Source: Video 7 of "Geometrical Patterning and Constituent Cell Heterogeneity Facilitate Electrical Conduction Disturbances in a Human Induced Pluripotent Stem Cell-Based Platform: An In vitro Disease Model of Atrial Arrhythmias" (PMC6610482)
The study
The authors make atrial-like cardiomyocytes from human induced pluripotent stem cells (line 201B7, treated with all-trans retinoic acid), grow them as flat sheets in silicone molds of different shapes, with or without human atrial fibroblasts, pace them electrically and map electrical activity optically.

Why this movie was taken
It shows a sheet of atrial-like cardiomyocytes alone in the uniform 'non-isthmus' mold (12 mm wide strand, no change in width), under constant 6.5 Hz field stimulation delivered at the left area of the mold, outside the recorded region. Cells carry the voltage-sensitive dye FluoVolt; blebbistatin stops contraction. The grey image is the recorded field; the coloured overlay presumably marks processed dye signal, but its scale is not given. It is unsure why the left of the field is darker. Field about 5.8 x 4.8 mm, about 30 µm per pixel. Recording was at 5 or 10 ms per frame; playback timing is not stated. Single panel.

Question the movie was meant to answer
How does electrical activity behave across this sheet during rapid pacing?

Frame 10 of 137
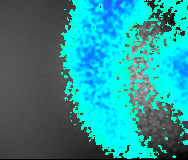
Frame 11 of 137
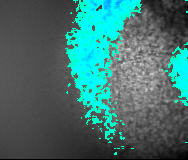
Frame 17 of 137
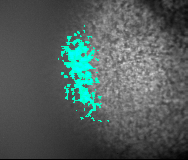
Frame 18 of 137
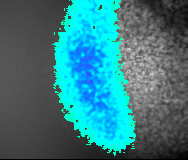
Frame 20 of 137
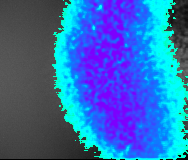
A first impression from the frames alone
Alternans boundaries may drift toward the pacing site during constant pacing. From my earlier full pass (only frames 1-45 are on these sheets): the far-edge pocket changes from short to long on odd beats between about beats 4 and 7, while the opposite phase near the stimulus fades. Inference: one process could explain both. A boundary leaving the readable field on the stimulus side while another enters from the far side would mean the whole phase pattern is moving upstream. Established: models of discordant alternans allow both fixed and travelling boundaries. Drift under a constant rate would argue against purely built-in regional differences.

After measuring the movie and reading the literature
Long-short heartbeat boundaries creep toward the pacing site
In one recording of a sheet of human stem-cell-derived atrial cells paced at a fixed fast rate, both lines separating regions whose long and short beats alternate in opposite order moved toward the pacing side over nine beats, by about 0.1 to 0.15 millimetres per beat.

First, the limits. This is one sheet, one movie and nine beats. No other movie repeats the condition, and the tests that would identify the cause (restitution, calcium, another rate, time since pacing began) cannot be run on these files.

At fast rates heart cells often alternate long and short action potentials. Where neighbouring regions do so in opposite order, a line of no alternation separates them. The first reader suspected that these lines move toward the pacing site. Within this movie they do: 2 of 2 lines.

I decoded the colour overlay and measured each beat at each place. In the far-edge pocket odd beats go from 42 to 67 ms while even beats fall from 72 to 34 ms, reversing near beat 5. In the stimulus-side band the opposite phase fades from +11.5 ms and ends slightly reversed. The line near the stimulus moves from x = 94 to 78 pixels; the far line enters near 178 and reaches 162, at about 0.1 and 0.15 mm per beat. Duration, peak and area agree in direction, and the maximum between the lines shifts the same way.

Bleaching or baseline drift would affect odd and even beats alike, and a uniform change in alternans would move the two lines in opposite directions. Purely fixed regional differences would hold them still. Regional differences probably still matter: only the middle of the far edge reverses.

The likeliest cause, inferred, is interaction between duration and conduction speed. Transit alternates between 29-34 and 40-47 ms, and published work links that mechanism to motion toward the pacing site. Against a simple version, the lines differ in speed, the far line slows in duration and area, and the interval near the stimulus keeps its order while duration there reverses.

Figure 6H runs to 18 beats. Its far-edge trace matches the movie (r = 0.96, by-eye readings, best of 10 alignments) and then levels off in reversed order; the mid-field trace weakens without reversing. Settling after pacing onset is therefore more likely than endless travel.

The paper plots these reversals but the passages read do not comment on them. Its supplementary TIFs were not opened. The 5 Hz isthmus sheet shows mild alternans without reversal, and Videos 4 and 5 are identical files.

Lines moving toward the pacing site are tabulated in canine ventricle, and drifting islands described in rat sheets. What is left as new is beat-by-beat tracking in one human atrial-like sheet: a new case of a known kind.

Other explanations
1. Bleaching, baseline drift or detrending: <3%. Slow drift cancels in the odd-even comparison, scaling cannot move a zero, and a uniform change of alternans would send the two lines in opposite directions; both move left.
2. Mismatch between 10 ms frames and the 153.8 ms period: <3%. Fractional phase advances uniformly, reversals reach tens of ms, and peak height reverses too.
3. Fixed regional differences with fixed lines, as the sole cause: <5%. Crossings shift about 16 px (far line, 15-16) against an error of 1 px or less. A contribution is likely, since only the middle of the far edge reverses.
4. Changing incoming rhythm: about 5%. The interval at x = 72 keeps its order, but the stimulus itself was outside the field and unrecorded.
5. Settling after pacing onset rather than sustained travel: about 60-65%. This is a version of the main explanation, favoured by the slowing and by the plateau in Figure 6H. Onset time is unknown.
6. Calcium-driven discordance: not testable. PMC3877395 predicts nodes that do not move toward the pacing site on a rate change for its fluctuation-driven form; it also cites a calcium-driven case in which nodes can move only toward the pacing site, so calcium is not excluded.

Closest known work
NEAREST, opened: PMC3630331 (Gizzi 2013, passages), canine right ventricle. Same: its summary table separates stable nodal lines ("did not move at a given CL", 57%/78%) from lines moving toward the pacing site (36%/15%) or away (7%/7%). It also reports rabbit studies in which lines moved toward the pacing site, or in either direction, and multiple lines drifted to a boundary and disappeared. Differs: ventricle, mainly steady state.
PMC4829862 (opened): fibrotic neonatal rat ventricular sheets; discordant islands drift toward one another during rapid pacing; cites earlier discordant alternans in rat monolayers (de Diego 2008).
PMC3877395 (opened): simulation; describes pacing-site-directed motion for the conduction mechanism, static nodes for its own.
PMC5655020 (opened): rabbit, multiple nodes; no beat-by-beat drift in the passages read.
PMC7780813 (opened, searched): human stem-cell atrial sheets; "alternans" only in a reference.
Not openable: Hayashi 2007 (PMC1751420) and Mironov 2008 (PMC2574713), known here only through the papers above.
WHAT IS LEFT AS NEW: beat-by-beat tracking of two such lines in one human stem-cell atrial-like sheet. My searches found no such report in the open collection; that is not proof of absence.

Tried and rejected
Threshold dependence (peak and area give the same direction), row choice (bootstrap, three bands), frame aliasing and a changing input interval: none explains the motion. The isthmus movies cannot serve as repeats: block dominates, and Video_4 duplicates Video_5, so no separate 6 Hz recording is available. Figure 6H heights were read by eye from a low-resolution image, and the best of 10 alignments was kept; they are supportive only. An idea that the whole pattern shifts rigidly was dropped because the lines differ in speed.

